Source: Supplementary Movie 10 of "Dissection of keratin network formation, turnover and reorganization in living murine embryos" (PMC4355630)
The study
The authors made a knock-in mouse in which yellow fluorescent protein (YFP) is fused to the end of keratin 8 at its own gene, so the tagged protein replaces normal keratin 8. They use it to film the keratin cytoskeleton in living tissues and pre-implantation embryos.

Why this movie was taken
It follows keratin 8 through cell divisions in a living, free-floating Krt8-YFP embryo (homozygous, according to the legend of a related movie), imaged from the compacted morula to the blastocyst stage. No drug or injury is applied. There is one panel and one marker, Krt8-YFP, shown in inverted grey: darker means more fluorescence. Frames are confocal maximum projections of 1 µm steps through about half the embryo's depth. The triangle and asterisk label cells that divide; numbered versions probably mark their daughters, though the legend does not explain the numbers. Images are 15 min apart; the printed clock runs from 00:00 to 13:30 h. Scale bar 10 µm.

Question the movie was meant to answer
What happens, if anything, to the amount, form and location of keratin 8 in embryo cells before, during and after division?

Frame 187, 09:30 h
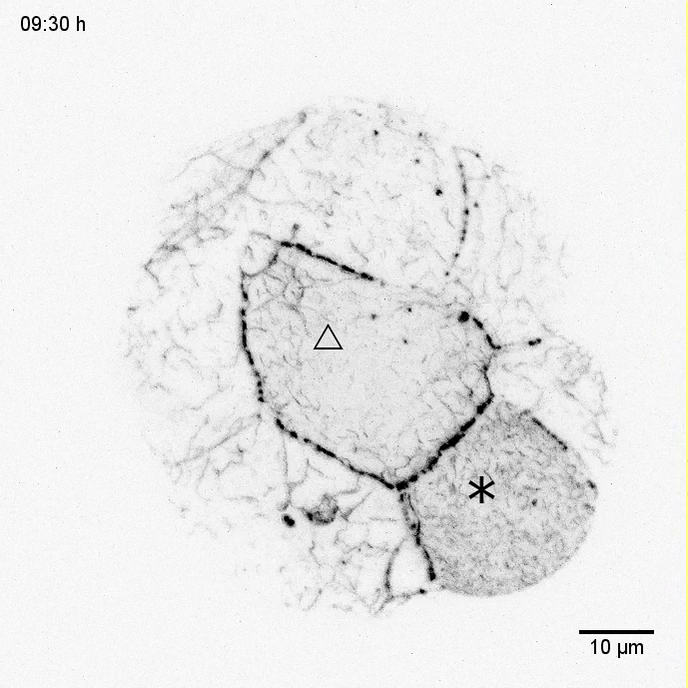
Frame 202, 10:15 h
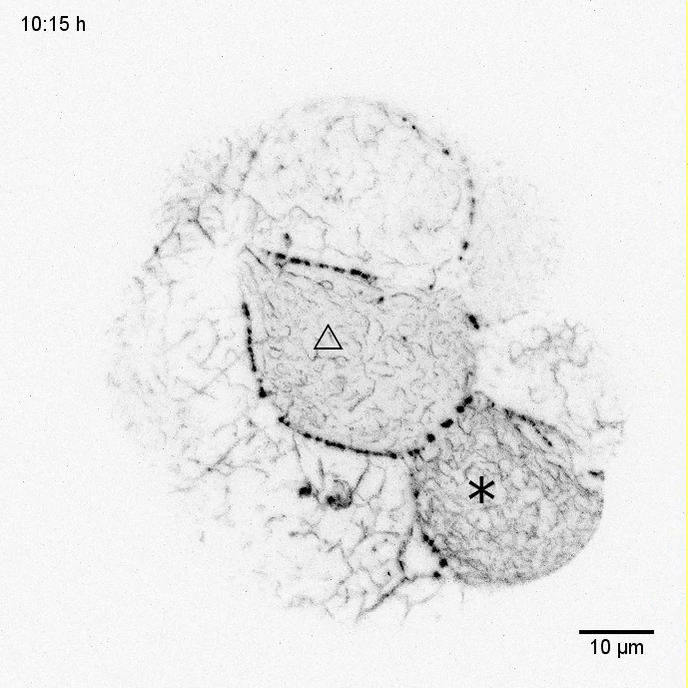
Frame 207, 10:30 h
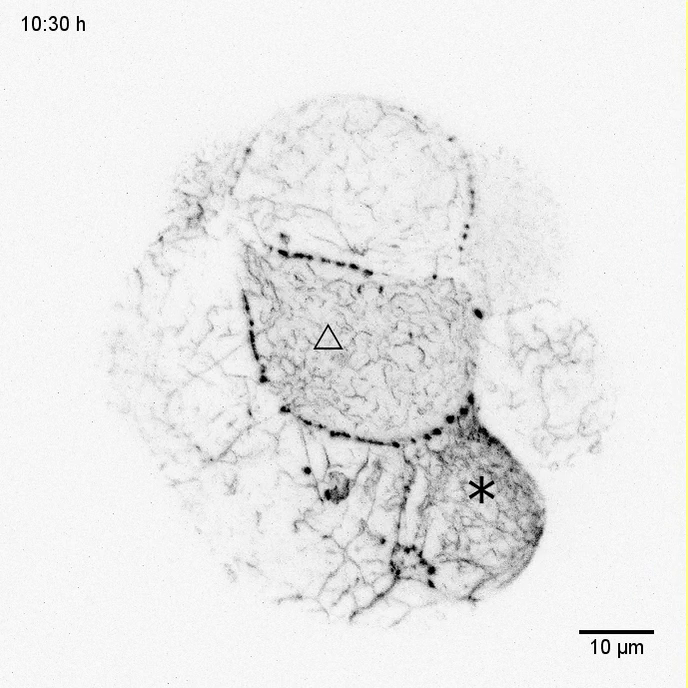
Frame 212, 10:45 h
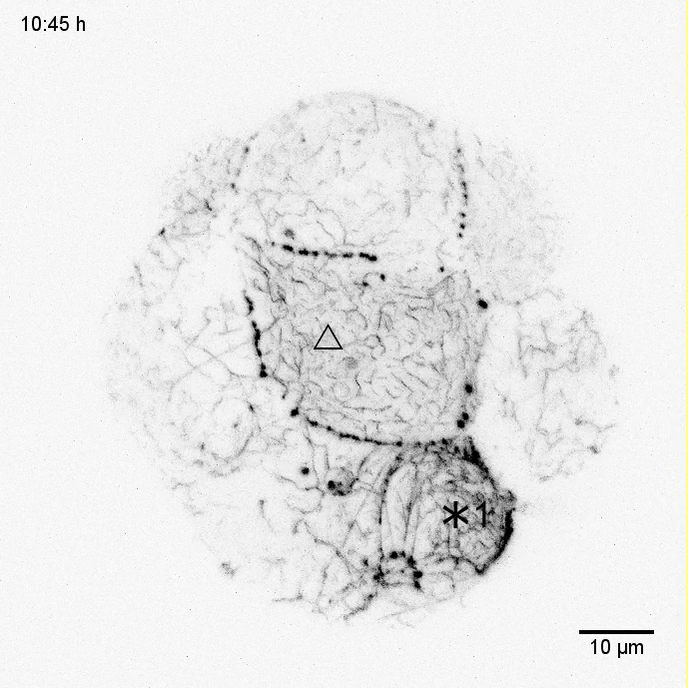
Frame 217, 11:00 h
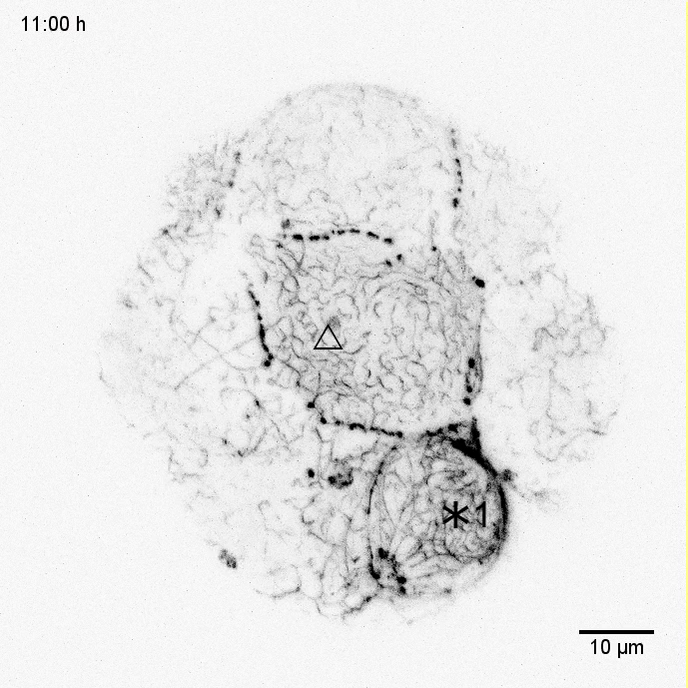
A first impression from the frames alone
Keratin filaments regrow from scattered sites within the haze before the cell visibly divides. Seen: short threads appear throughout the asterisk cell from about 09:15 h and in the triangle cell from 10:00 h. They lengthen and curl while haze persists. The triangle cell furrows only at 11:15 h. The first mesh was most developed beside contacts, but this regrowth is dispersed. Inference: polymerisation may resume in prometaphase or metaphase by a route that does not need contacts, so mitotic exit may not be the trigger. Alternatives are a soluble pool concentrated by cell shrinkage, or anaphase beginning out of view.

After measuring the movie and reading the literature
Keratin threads regrow before the cell divides
In two labelled cells of one mouse embryo, the keratin skeleton partly melts into a haze as the cell prepares to divide, and threads then rebuild throughout the cell before any cleavage is seen, although a dividing cell in a second embryo did not clearly do this.

The key tests, a chromosome marker and a mitotic kinase readout, cannot be run on this movie, and the one dividing cell in another movie does not clearly repeat the finding. What is seen is nevertheless real in both labelled cells, 2 of 2, of one embryo.

When these cells enter mitosis their keratin network thins and a haze appears. The triangle cell is the best case because it splits in view. At 09:30 its centre is nearly smooth. Threads then appear across it, lengthen and curl, and at 11:00 it is packed with them, still undivided; the furrow is there at 11:15. Detected thread length rose from 75 to 231 um while visible area shrank, and fluorescence in thin structures rose 1.8-fold. The asterisk cell rose from 57 to 228 um, though it kept some threads throughout and one daughter is hidden. A third, unlabelled cell rose weakly and unevenly and was not seen to divide.

Growth in the triangle cell was dispersed, with more gain in the core than near the edge. Amplified background gave no threads, and moving the outlines did not change the result.

Several measurements narrow the claim. If the detection threshold rises with the haze, early growth mostly vanishes and secure growth starts about 10:30 in the triangle cell and 10:15 in the asterisk cell. In Movie 9 a faint pre-furrow rise disappears under the same scaling. That cell has less keratin and a shorter hazy phase, so stage and mitotic delay cannot be separated. Signal between threads rose too, so transfer from a soluble pool is not shown.

Movie 9 gains a clear furrow within one 5-minute step, so threads 45 minutes before the triangle cell's furrow probably precede anaphase. This is inference. The first reader's interpretation is partly supported: regrowth needs neither contacts nearby nor, probably, anaphase. It does not show independence from mitotic exit, because in 2-cell mouse embryos cyclin B1 starts falling about an hour before anaphase. Joining of unresolved fragments remains possible.

The source paper displays the stage in Figure 7d', but its movie legend describes fragmentation in prometaphase and network formation in ana-telophase. Figures 5 and 6 do not address it. What is left as new is the order: minimum, dispersed growth, then furrow, in two cells. I found no printed report, but older cell-culture papers were out of reach. It is a modest, testable lead.

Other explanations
1. Surviving fragments join without new polymer (about 0.2 alone). For: asterisk threads never vanish; piece number falls late; particles fuse in interphase. Against: fluorescence in thin structures rises 1.8-fold and 1.7-fold, more than joining of already visible pieces gives; joining of sub-resolution pieces is not excluded.
2. Rounding or new synthesis brightens existing threads (about 0.2 as the main account). For: integrated fluorescence rises 31% (triangle) and 41% (asterisk), and haze-scaling removes most of the early rise and all of the Movie 9 rise. Against: the late rise survives scaling and outline jitter, and the thread share rises.
3. Unseen earlier anaphase (about 0.1 triangle, 0.25 asterisk). Against: triangle is one outline at 11:00, pinched at 11:15.
4. Lengthened mitosis, for example by light stress (about 0.3 as a contributor). For: haze to furrow about 1.75-2 h here against about 1.1 h in Movie 9, where threads do not clearly return. Against: Movie 9 is an earlier stage with less keratin, so the two are confounded.
5. Noise or compression (<0.03): null gave 0.

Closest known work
Nearest opened: PMC4355630, the source. Same: these cells, haze at entry, Figure 7d' threads. New here: a measured minimum followed by dispersed growth before the furrow, against its legend's timing. PMC7010626 (opened by keyword): keratin 8-EYFP embryos, growth starting at desmosomes; nothing on mitosis matched. PMC9751397 (opened by keyword): cites Lim 2020 (not opened) on unequal keratin inheritance at embryo division. PMC6744490 (opened by keyword): vimentin either stays as cortical filaments or disassembles in mitosis; passages read show no regrowth before anaphase. PMC5575289, PMC10965688 (opened by keyword): cyclin B1 and securin fall well before anaphase in 2-cell mouse embryos; no keratin. Older cultured-cell keratin papers were not found in the searchable set, so absence from print is provisional.

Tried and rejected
Noise, saturation, rescaling and outline placement as causes. Transfer from a shrinking soluble pool: haze and non-thread signal rose. A contact-led wave: core gains were larger in the triangle cell. A firm onset: shifts from 09:45 to about 10:30 with threshold. Repetition in Movie 9: lost after haze-scaling. The third cell in Movie 10: rises 0.10 -> 0.29 overall but dips at 13:15 (0.17) and its thread share only goes 0.209 -> 0.239; it supports weakly. Ten literature searches found no earlier report.

